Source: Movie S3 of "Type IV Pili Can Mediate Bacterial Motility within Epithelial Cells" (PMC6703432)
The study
The authors infect cultured human epithelial cells with the bacterium Pseudomonas aeruginosa PAO1 and film live intracellular bacteria, comparing wild type with mutants in type IV pili, the surface appendages used for twitching motility.

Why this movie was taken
It repeats, with clean deletion mutants and complemented strains, a comparison first made with transposon mutants. Human corneal epithelial cells (hTCEpi) are shown in grey by wide-field DIC, with GFP fluorescence in green. Top row, left to right: PAO1, ΔpilA (lacks the pilin subunit, so no pili) and ΔpilT (has pili but lacks the retraction ATPase), all carrying a GFP reporter of type III secretion system (T3SS) expression. Bottom row: PAO1 (presumably the same T3SS reporter), ΔpilA carrying a pilA plasmid and ΔpilT carrying a pilT plasmid; in the last two, GFP reports pilA or pilT expression, not T3SS, so brightness is not comparable with the other panels. Amikacin, present from 3 h, kills extracellular bacteria. The clock is hours:minutes after inoculation, 04:00 to 09:45, one frame per 15 min; ×40, scale bars 20 µm.

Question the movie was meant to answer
How are the bacteria of each strain distributed inside the host cells over time, and does restoring the deleted gene change this?

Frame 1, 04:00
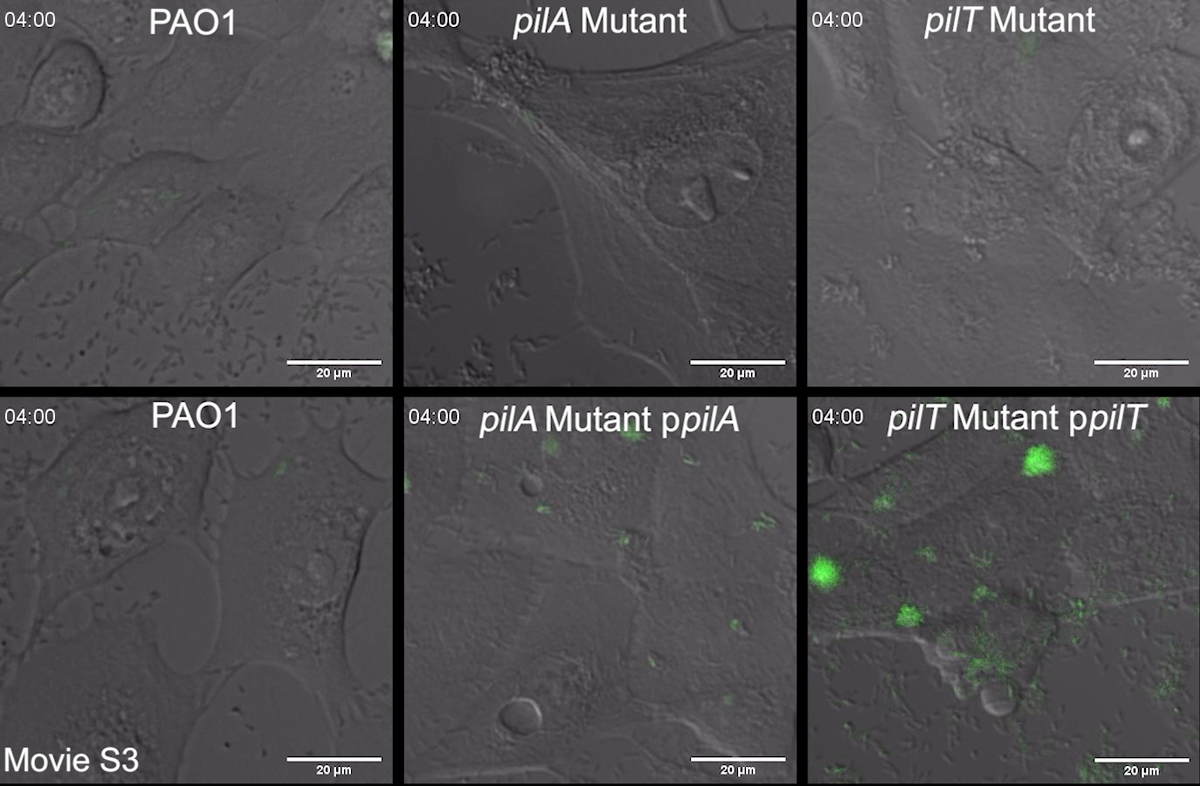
Human corneal epithelial cells here host *Pseudomonas aeruginosa* that entered during the first three hours. Amikacin penetrates host cells poorly, so it kills bacteria outside while those inside survive and can multiply. From other work, the T3SS injects effectors such as ExoS, which help PAO1 escape vacuoles, replicate and make host cells bleb. Type IV pili are polymers of PilA that extend, attach and are pulled back by the PilT motor, dragging the bacterium along. Without PilA there is nothing to pull; without PilT the pili stay out and cannot pull. The experiment asks whether this motor also spreads bacteria through host cytoplasm.

At 04:00 infection is just becoming visible. The epithelial cells are mostly spread and attached. In both PAO1 panels only a few faint rods over the cells report T3SS expression, while the many rods on bare substrate are dark, so their T3SS is off or they are already dead. ΔpilA and ΔpilT show almost no reporter signal, too little to judge distribution. The complemented ΔpilA has a few small bright groups over cells. Complemented ΔpilT already has dense bright clumps near a blebbing cell, but its reporter also lights rods outside cells, so GFP alone does not prove an intracellular position.

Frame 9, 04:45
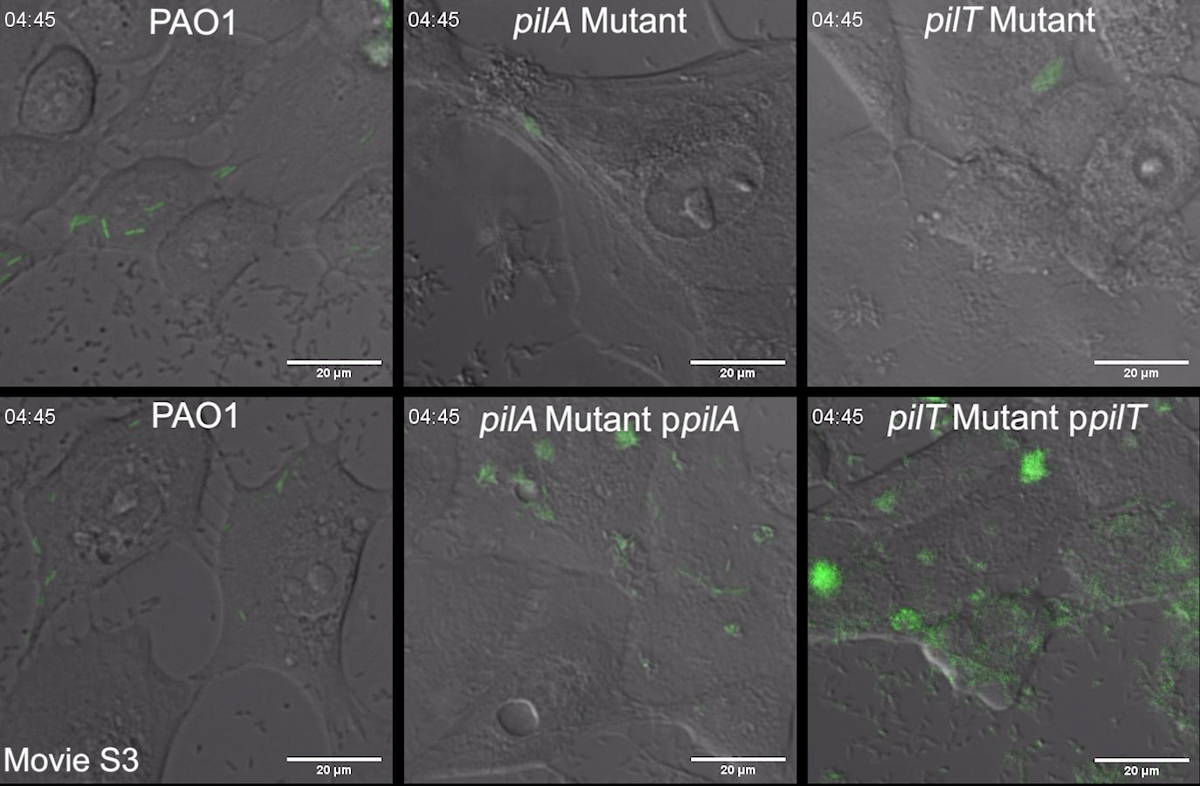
The bacteria inside the epithelial cells are switching on T3SS, and the strains begin to differ in how they are arranged. In the upper PAO1 panel, a few faint rods have become about ten brighter ones, lying singly or in small groups, mostly over one cell and its edge; the other PAO1 panel also gains a few separate rods. Neighbouring rods on bare substrate stay dark, which fits T3SS induction by the host interior and killing outside. ΔpilA shows one small focus and ΔpilT one tight bundle of aligned rods, both brightening without leaving their place in the host. Daughters that stay together after division would produce this, but one focus per strain is thin evidence.

Complemented ΔpilA forms more groups, plus a short line of rods. In complemented ΔpilT, diffuse signal spreads over two cells while the dense clumps hardly move, so any restored motility is probably uneven. Its substrate rods keep their faint signal, so amikacin has not yet visibly emptied them. The nearby host cell's smaller blebs smooth out and its largest one is flattening, so that blebbing is at least partly reversible.

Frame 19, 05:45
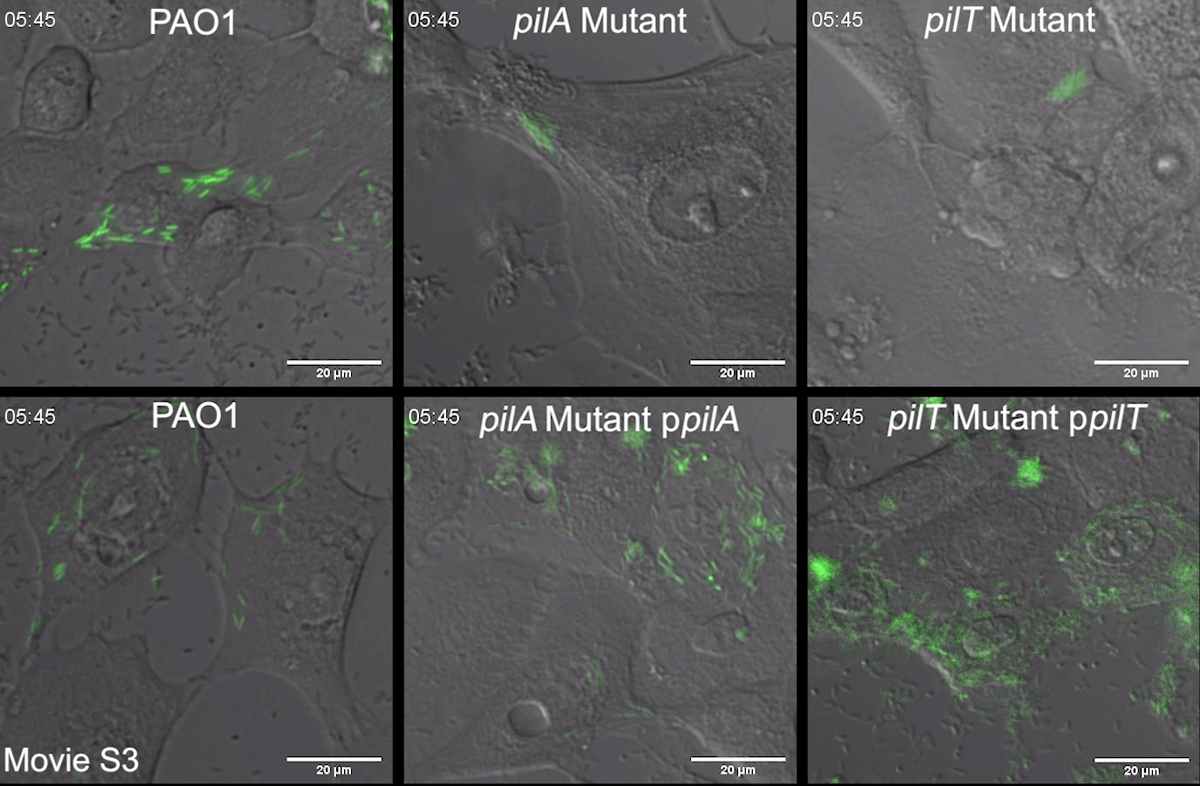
The bacteria are multiplying inside the epithelial cells, and the strains now differ in what happens to the daughters. PAO1 goes from about ten T3SS-positive rods to thirty or more in the upper panel. They form loose rows and clusters but also appear in separate places and neighbouring cells. The lower PAO1 panel gains scattered rods, some around a nucleus. ΔpilA's single focus instead lengthens from about 5 to 10 µm into a packed bundle beside fibre-like host structures, while ΔpilT's bundle brightens but widens little. Joined daughters pushing each other along would explain the ΔpilA shape without twitching. Other work places T3SS-expressing bacteria mainly in the cytosol (PMC9765609), so a confining vacuole is less likely, though not excluded.

Beside the PAO1-filled cell, a neighbour without T3SS-positive rods starts to pull in and round up, so host injury is not limited to visibly infected cells.

Complemented ΔpilA fills one cell quickly: rods ring its nucleus by 05:15, then gather in denser groups. The first rods appear beside another nucleus by 05:30, and compact groups in a third cell begin to loosen. In complemented ΔpilT, one clump loosens and rods occupy three cells outside the nuclei, consistent with restored retraction spreading them. Two bright clumps persist. Those nuclei become sharply outlined, perhaps early host injury.

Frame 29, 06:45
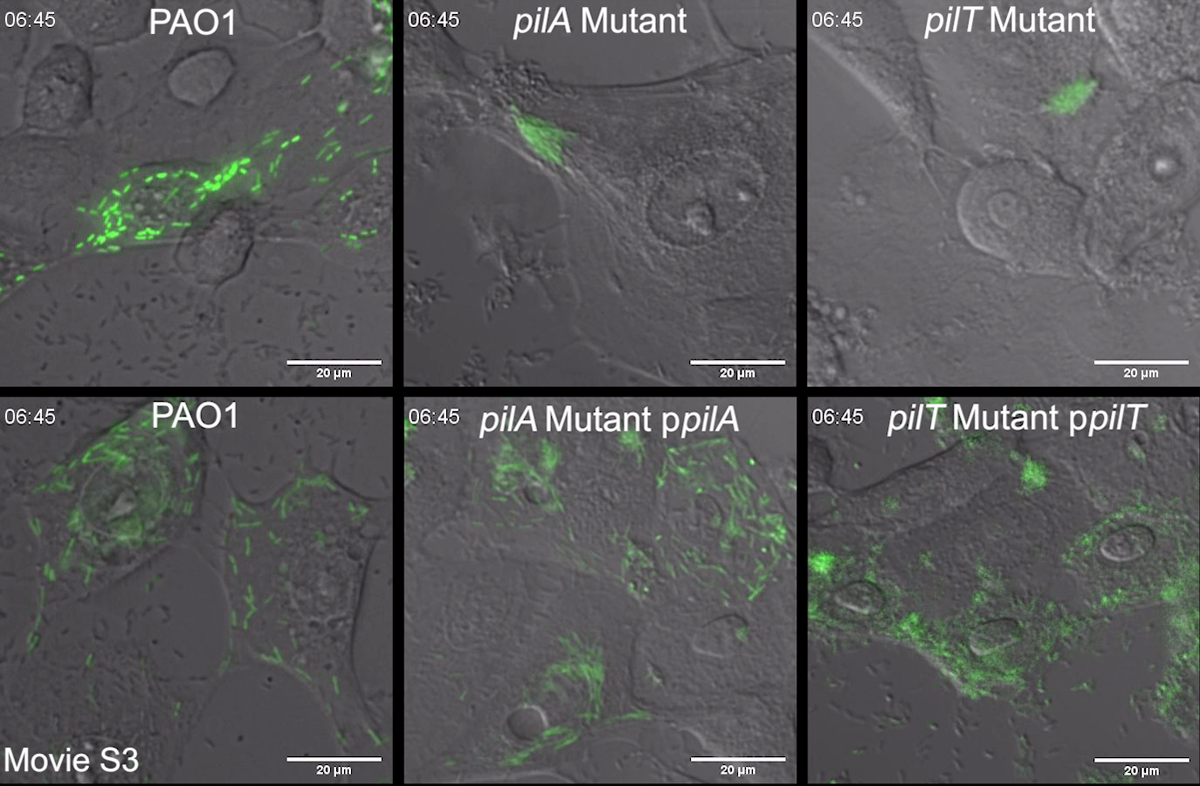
PAO1 now spreads through whole host cells, while the mutants multiply in place. In the upper PAO1 panel, T3SS-positive rods surround one nucleus and extend in a stream along the cell. From one 15-min frame to the next, only about a quarter of the area they occupy overlaps, and less in the lower panel, against more than 80% for both mutants; growth alone would not easily rearrange PAO1 so fast. Long rods at 06:15 give way to shorter ones by 06:45, many lying end to end, so divisions have probably outpaced elongation. In the lower panel, rods fill the cytoplasm around another nucleus and line neighbouring cell margins.

ΔpilA's bundle doubles in area into a wedge and ΔpilT's thickens into a spindle, both anchored where they began. Thus the mutants can replicate and express T3SS; what they lack is dispersal, as expected without pilus retraction.

In complemented ΔpilA, the few rods beside a second nucleus have become a curved band around it, which supports rescue. Complemented ΔpilT remains dispersed, with dense clumps fading. Its host nuclei shrink and sharpen, making injury likelier than a focus change.

Cells without T3SS-positive rods react too. One beside the PAO1-filled cell rounds up; on another, a smooth bulge about 3 µm wide at 06:00 reaches about 14 µm by 06:45. Beside the ΔpilT bundle, one cell's blebs give way to a smooth, rounded swelling.

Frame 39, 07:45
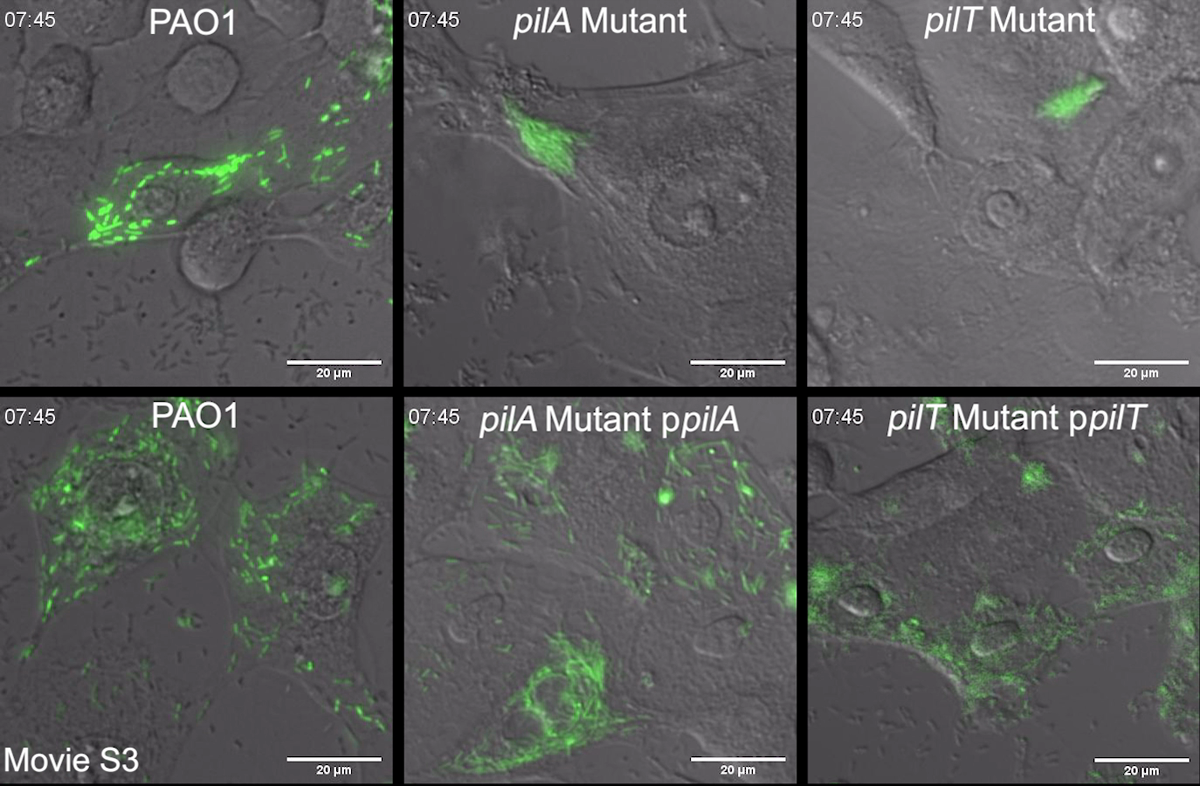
Dispersed bacteria now occupy host cells that are failing, and upper-panel PAO1 nearly stops expanding while the confined mutants keep multiplying. Its T3SS signal rises only about a fifth over the hour, and rods shift less between frames than before, though crowding hides some movement. The nucleus they surround shrinks and sharpens. In the lower panel, the signal triples, rods become shorter and more numerous, and the host cells lose their crisp margins, fitting continued division within deteriorating cells.

ΔpilA's wedge grows from about 55 to 85 µm² and ΔpilT's spindle from about 40 to 50 µm². The reporter signal roughly doubles in both, without T3SS-positive rods breaking away, so lack of dispersal does not stop growth here. Near the ΔpilT bundle, the swollen host cell collapses between 07:15 and 07:30, leaving a small, sharp nucleus. It shows no reporter-positive bacteria, so effectors delivered from outside, or bacteria below detection, may have injured it.

Complemented ΔpilA fills its lower cell around the nucleus, strengthening the rescue; a smooth round body there, about 8 µm wide and possibly a vacuole, loses its bright rim but remains a rod-free space. In another cell, bright round bodies about 3 µm wide appear from 07:30, perhaps clumps or stressed bacteria. Complemented ΔpilT remains dispersed but dims by about a fifth. Amikacin entering leaky hosts, reduced pilT expression or bleaching could explain this.

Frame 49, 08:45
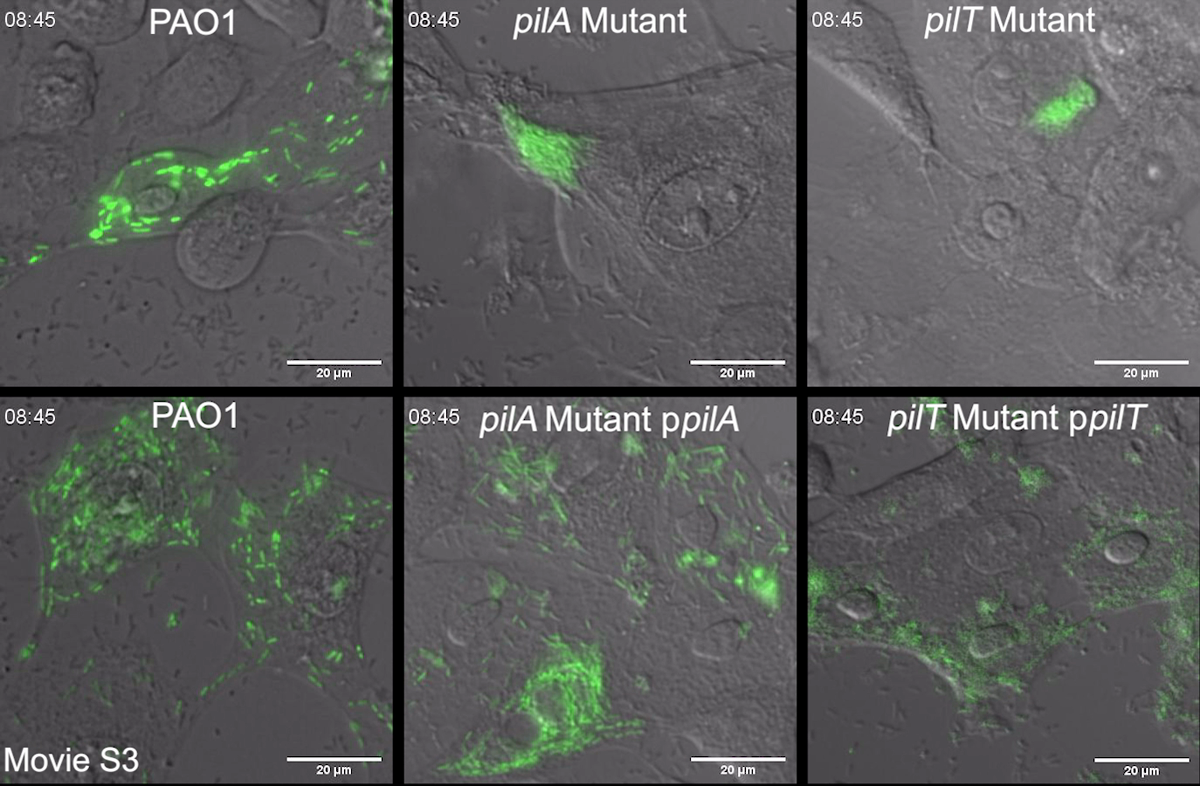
Bacterial expansion stalls in several host cells, and hosts around confined bacteria now deteriorate too, so ΔpilA need not disperse for its host to be affected. PAO1 signal is flat in the upper panel and nearly flat in the lower from 08:00. ΔpilA's wedge reaches about 110 µm² and ΔpilT's bundle about 55 µm² by 08:30, then both stop enlarging. In other work, the area of intracellular PAO1 likewise rose until 7 to 8 h, and survival required an intact host membrane that keeps amikacin out (PMC8853526). Failing hosts or exhausted nutrients could therefore be limiting.

Between 08:30 and 08:45 a smooth bulge appears beside the ΔpilA wedge and the nearby nucleus gains a sharper outline, probably early injury, though a focus shift could contribute because nuclei also become clearer in the ΔpilT and complemented ΔpilT panels. No T3SS-positive rods break away. About ten dark rods now lie over the thin host margin; they may be dead rods that drifted there or bacteria with T3SS off.

In the upper PAO1 panel, some T3SS-positive rods still regroup around the nucleus while the host margin lifts above them. Faint haze fills that cell, perhaps GFP from lysed bacteria or rods out of focus. The neighbouring cell's bulge swells from about 15 to 19 µm, while the bulge on another dark cell flattens.

Lower-panel PAO1 and both complemented strains remain dispersed. In one complemented ΔpilA cell, bright bodies change place and gather.

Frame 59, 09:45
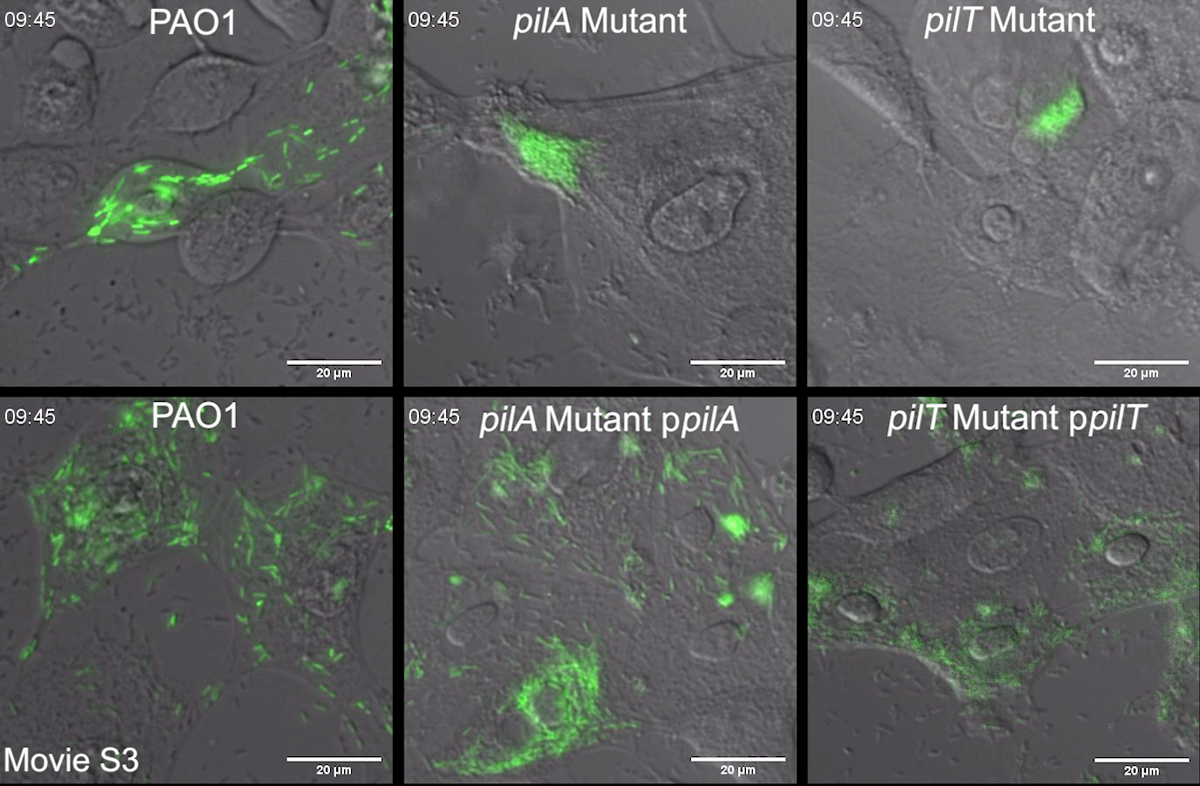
The strains end as they diverged: rods with working pili occupy whole host cells, while both mutants remain in single masses even as their hosts deteriorate. Neither the mutants nor PAO1 expand further. In the upper PAO1 panel, a dense T3SS-positive group lies over the nucleus at 09:00, is gone by 09:15, and another forms above it by 09:30. Rods just below the nucleus barely move, so motility is uneven or intermittent. The neighbouring cell's bulge has stopped swelling.

ΔpilA's wedge sheds no T3SS-positive rods, yet its host nucleus shrinks and becomes indented, making injury likelier than a focus shift; the bulge beside the wedge has opened into a ridge along the cell margin. The ΔpilT bundle also stays compact as smooth, rounded swellings appear beside it.

In complemented ΔpilA, bright compact bodies 3 to 5 µm across persist among fewer loose rods. One near a nucleus appears to shift about 8 µm between 09:30 and 09:45 while another stays put, so they may be bacterial clusters or bacteria-filled vacuoles, only some of them fixed. Elsewhere it, like the dimming complemented ΔpilT, stays dispersed, and the latter's dense clumps have largely faded. Restoring each gene therefore goes with spread, supporting pilus retraction as the mechanism, although few cells are shown and the complemented strains' reporter differs.

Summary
*Pseudomonas* that has entered corneal epithelial cells survives amikacin, switches on its T3SS and multiplies. Type IV pili extend, attach and are retracted by PilT, which can drag daughter bacteria apart. At 04:00 only a few faint T3SS-positive rods lie over PAO1-infected cells, and the mutants show almost no signal. By 05:45 PAO1 rods lie in several places and neighbouring cells, and by 06:45 they surround nuclei and stream along the cytoplasm, regrouping between frames. ΔpilA instead grows from one focus into a wedge of about 110 µm² and ΔpilT into a spindle of about 55 µm². Both remain anchored to 09:45, so they replicate and express T3SS without dispersing. Complemented ΔpilA encircles nuclei in two cells. Complemented ΔpilT occupies several cells by 05:45, while its dense clumps gradually fade. PAO1 stops expanding between about 07:30 and 08:00 and the mutants by about 08:45. Host nuclei sharpen or shrink and bulges appear, around confined bacteria and even on cells without T3SS-positive rods, so host deterioration does not require visible bacterial spread.

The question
PAO1 spreads through host cytoplasm, whereas ΔpilA and ΔpilT each stay in one compact mass. Restoring either gene gives a dispersed pattern. The contrast is clear at 05:45 and 06:45, when PAO1's occupied area overlaps by only about a quarter or less between 15-min frames against more than 80% in the mutants, and the distributions still differ at 09:45. Because ΔpilT has pili but fails like ΔpilA, retraction rather than pilus presence best explains spread; a companion movie of transposon mutants shows similar compact masses. The movie answers the distribution question clearly for these fields, but rescue only partly. Each mutant contributes one focus, complemented ΔpilT was already widespread with dense clumps at 04:00, and the complemented strains carry a different reporter, which may reveal bacteria that the T3SS reporter misses. Vacuolar confinement of the mutants is unlikely, because T3SS-expressing bacteria are mainly cytosolic in other work (PMC9765609), but not excluded.

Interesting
1. Complemented ΔpilA forms bright compact bodies, 3 to 5 µm wide, from 07:30 in a cell where loose rods lay earlier; some seem to change place while one stays fixed. Bacteria may be recaptured in vacuoles or autophagosomes, or may aggregate. The change is clear, its cause uncertain. LAMP1, LC3 or galectin-3 imaging, with bacterial viability staining, would separate these.

2. Host cells without reporter-positive bacteria are affected: one near the ΔpilT bundle collapses between 07:15 and 07:30, and near PAO1 one rounds up from 05:30 while another grows a bulge from 06:00 that later flattens. Effectors injected from outside, reporter-negative internal bacteria or signals from a neighbour could be responsible. I am confident of the events, not the cause. A constitutive fluorescent label, T3SS or effector mutants, and uninfected amikacin-treated controls would test this.

3. Growth stalls whether bacteria are dispersed or packed, and PAO1 rods shift less between frames after about 07:30. Amikacin entering leaky hosts, exhausted nutrients or crowding could be responsible; amikacin lysed exposed bacteria and removed their GFP quickly in other work (PMC5930308), so the lasting signal argues against sudden entry. I am confident of the plateau, less so of the slowing, because crowding raises apparent overlap. A membrane-permeability dye with faster imaging would test it.

